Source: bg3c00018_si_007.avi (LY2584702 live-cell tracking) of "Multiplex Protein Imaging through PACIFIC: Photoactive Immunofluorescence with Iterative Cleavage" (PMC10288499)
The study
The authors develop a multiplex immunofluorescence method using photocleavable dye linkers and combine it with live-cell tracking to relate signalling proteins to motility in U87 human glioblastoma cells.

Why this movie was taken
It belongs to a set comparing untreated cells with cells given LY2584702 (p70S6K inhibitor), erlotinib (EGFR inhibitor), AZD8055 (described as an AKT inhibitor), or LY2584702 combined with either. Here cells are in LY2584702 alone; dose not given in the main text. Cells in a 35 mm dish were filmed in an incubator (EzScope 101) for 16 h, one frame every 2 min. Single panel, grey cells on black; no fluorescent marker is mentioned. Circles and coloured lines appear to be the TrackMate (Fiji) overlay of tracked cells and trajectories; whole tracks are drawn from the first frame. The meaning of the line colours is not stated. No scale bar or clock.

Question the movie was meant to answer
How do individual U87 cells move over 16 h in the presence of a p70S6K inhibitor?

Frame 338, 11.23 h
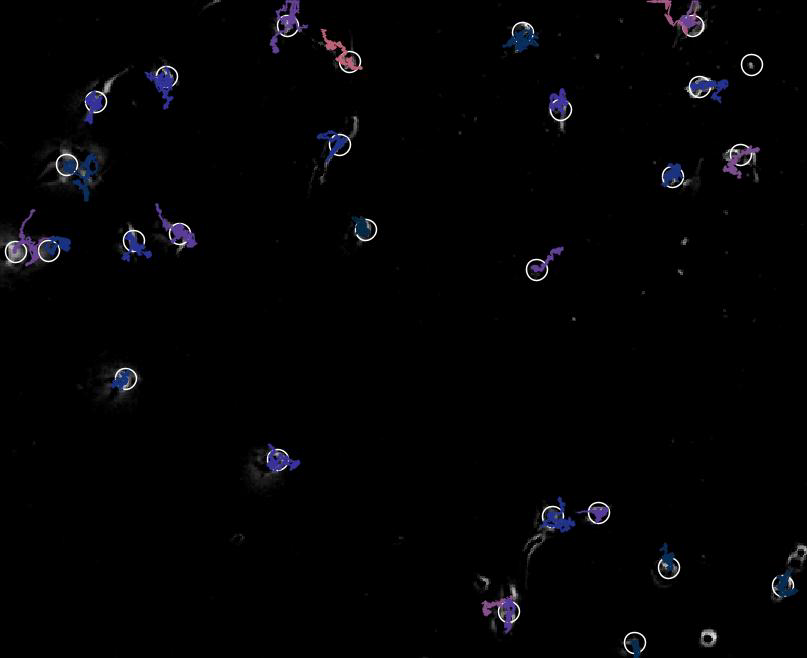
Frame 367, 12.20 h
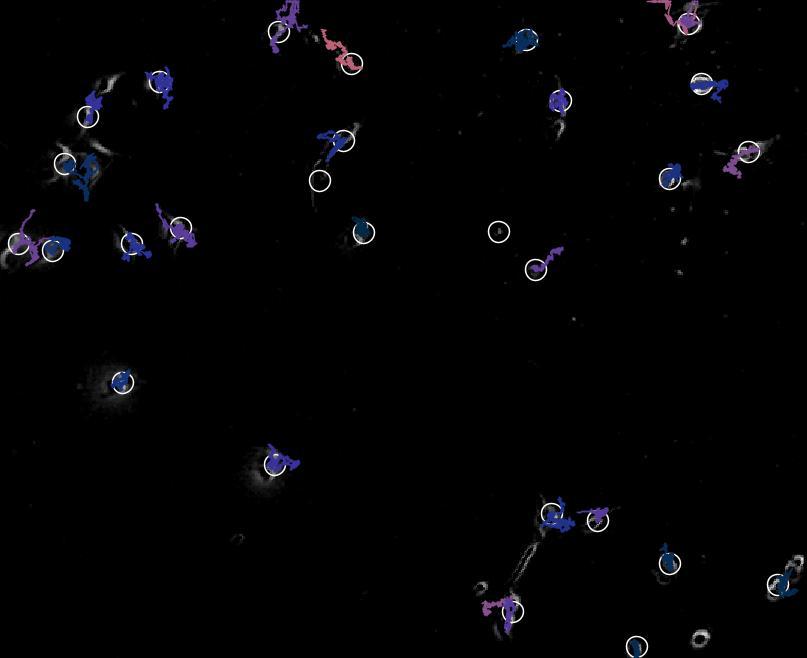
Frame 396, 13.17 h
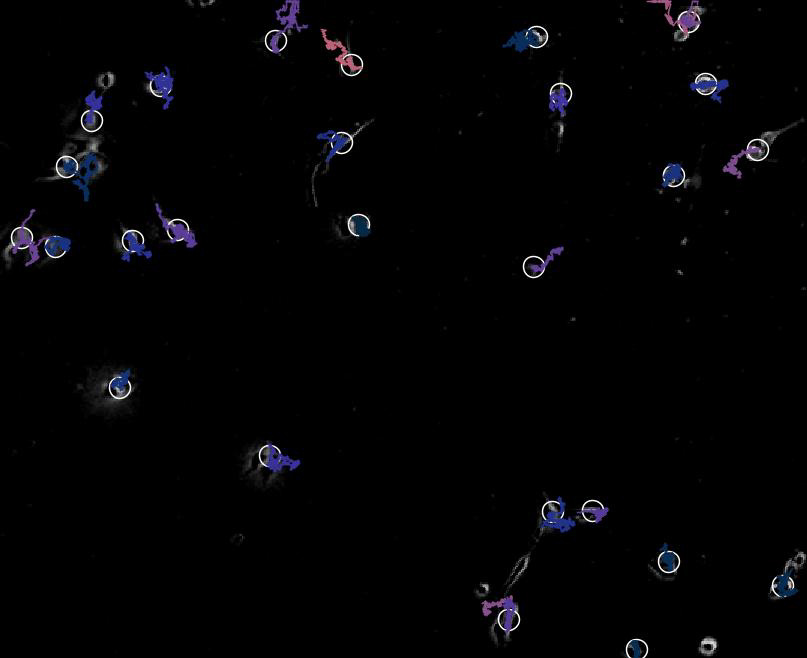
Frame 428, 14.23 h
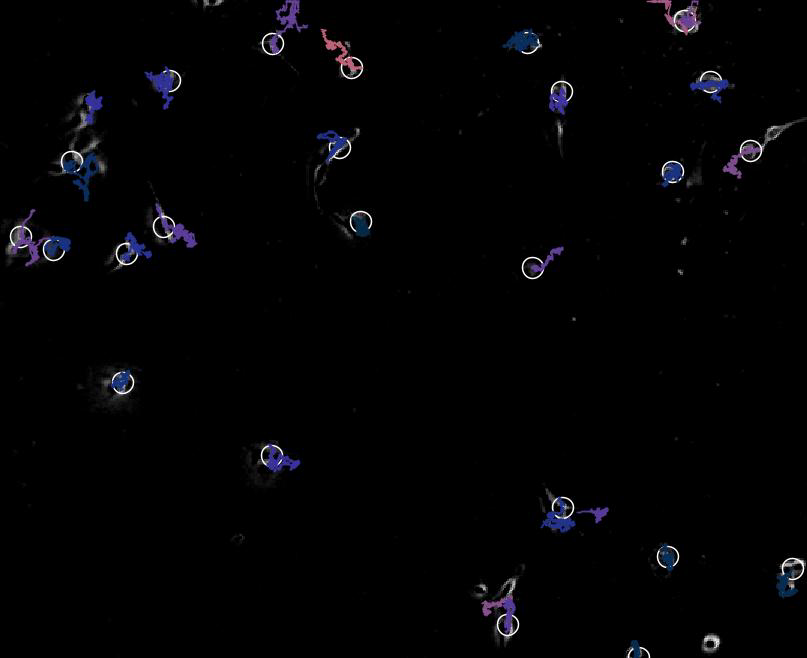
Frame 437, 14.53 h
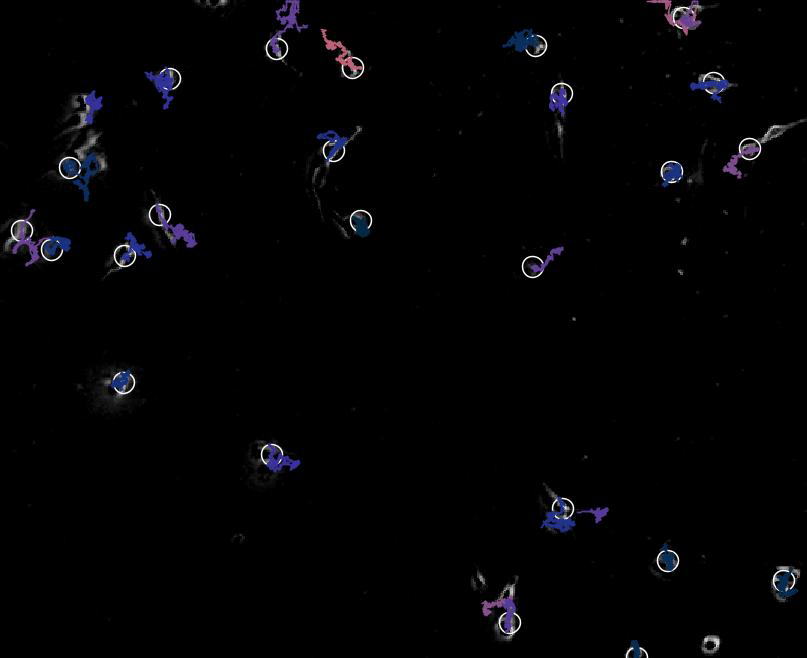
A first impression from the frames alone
The tracker misses elongated cells, including one of the clearest late travellers. Seen: the bipolar lower-right cell travels about a body width between 13.2 and 14.2 h without a marker on it. The strand-like upper-left cell is also unmarked, and its tracked neighbour loses its marker when it joins the elongated cluster. Markers stay mainly on compact bodies and briefly land on specks and processes. Inference: spot detection favours round bodies, so spindle cells, which may be the most mobile, are under-counted. That could make a condition with many elongated cells look falsely slow, and bias comparisons between drugs.

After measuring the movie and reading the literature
Tracker missed one fast, straight-moving tumour cell
In a film of brain tumour cells, thought to be drug-treated, the tracking software never marked one slender cell that moved more than twice as far as any of 23 marked cells over the same three hours, but it missed round cells too, and a general bias against slender cells is neither shown nor excluded.

The test that would settle the reader's inference was not run: hand-tracking missed and tracked cells in every condition. What follows confirms the observation and leaves the inferred bias open.

The first reader noticed a slender cell travelling without a tracking marker. It is there. From frame 335 to 430 a bipolar body with a closed outline leaves one clump, loses its tail and moves to another. It covers 55 px in 3.2 h with net/path 0.92. None of 23 marked cells in that window went beyond 24 px or 0.62. It had no marker in 96 of 96 frames, while its tracked neighbour was found in all 96. This is one cell in a window chosen for its movement, and other unmarked cells were not measured. The other statements also hold: the upper-left strand cell is unmarked in 51 of 51 frames, and its neighbour loses its marker after frame 425 on joining the cluster.

Is elongation the reason? The evidence is mixed. Against it, a round ring cell next to the spindle was also unmarked in 96 of 96 frames, other round bodies are unmarked by eye, the strand cell stayed unmarked when it rounded up, and many long cells elsewhere carry long tracks. For it, pooled over five other movies, coverage falls slightly, from 529/583 compact to 82/101 very long object-frames, though these are not independent and merged outlines blur the count. The spindle's blob score is above the median of all markers, which include specks, but below that of most marked objects. These scores come from display-clipped pixels, not the authors' input.

Are long cells faster? Among marked cells, no movie of six showed a significant link; the main movie leans that way on five elongated cells. Unmarked cells could not enter this test.

My preferred reading is ordinary incomplete tracking in crowded or faint places. The marker stayed with the clump from which the spindle emerged, but the spindle remained unmarked once separate, so the mechanism is untested.

The paper reports confinement ratio from TrackMate, and gives no settings or validation in the passages read. Fig. 5 does not address missed cells. One added cell would hardly shift its LY distribution; drug-specific loss is untested.

Label-free tracking that loses spread or irregular cells is known (PMC6397148, PMC7670479). What is new is one measured instance, in a movie whose drug label rests on file order.

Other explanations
(1) Spot detection loses elongated cells more often than round ones (about 30%). For: spindle, strand cell and late cluster unmarked; unmarked elongated objects have weaker blob scores than marked objects; pooled coverage 0.91 compact to 0.81 very long. Against: round cells missed too; the fall is small and not consistent between movies; that these long cells are also faster is unsupported (no significant shape-displacement link in 6 of 6 movies, including main), though only marked cells could enter that test.
(2) The spindle is a process strung between cells or debris (about 5%). For: joined at both ends around frames 360-405. Against: closed body outline, tail detaches by frame 410, body translates.
(3) Overlay or splice artefact (about 5%). Blank frames 272 and 438 are outside frames 335-430; the neighbour's marker is present in 96/96.
Separate consequence, untested: that missed cells make LY2584702 look falsely confined. One added cell would hardly shift the many-dot distribution in Fig. 5f (inference).

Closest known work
PMC6397148 (opened), nearest: label-free immune-cell tracking in which spreading or low-contrast cells escape detection, fragmenting tracks and distorting readouts; its candidate step also discards very elongated objects. Same class of problem; different cells and software.
PMC7670479 (opened): StarDist plus TrackMate; warns that brightfield cells with complex, changing shapes may fail because StarDist is mostly designed for round or compact shapes. Different detector.
PMC11957292 (listed in a check, not opened): label-free tracking of mesenchymal migration.
Left as new: only this one measured instance, in this movie.

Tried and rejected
Main-movie automatic coverage (compact 153/254 = 0.60; 1.5-2.2 112/142 = 0.79; 2.2-3.2 43/50 = 0.86; >3.2 12/18 = 0.67) is not used as a rate: my marker finder misses markers on bright saturated cells, so compact coverage is too low. The same fault contaminates the blob scores of unmarked compact objects. In all movies, an outline joining several cells counts as covered if it has one marker, which inflates coverage of long objects and could hide a bias. Three frames were inspected by eye instead. The first marker finder found 13 markers in main and was loosened; one batch gave no output. Main-movie marked elongated cells moved somewhat more (0.63 vs 0.39 diameters per 3.3 h), but n = 5 of 43, rho 0.25, p = 0.11: this leans the reader's way without deciding it. Searches on glioma shape and speed gave nothing directly usable.

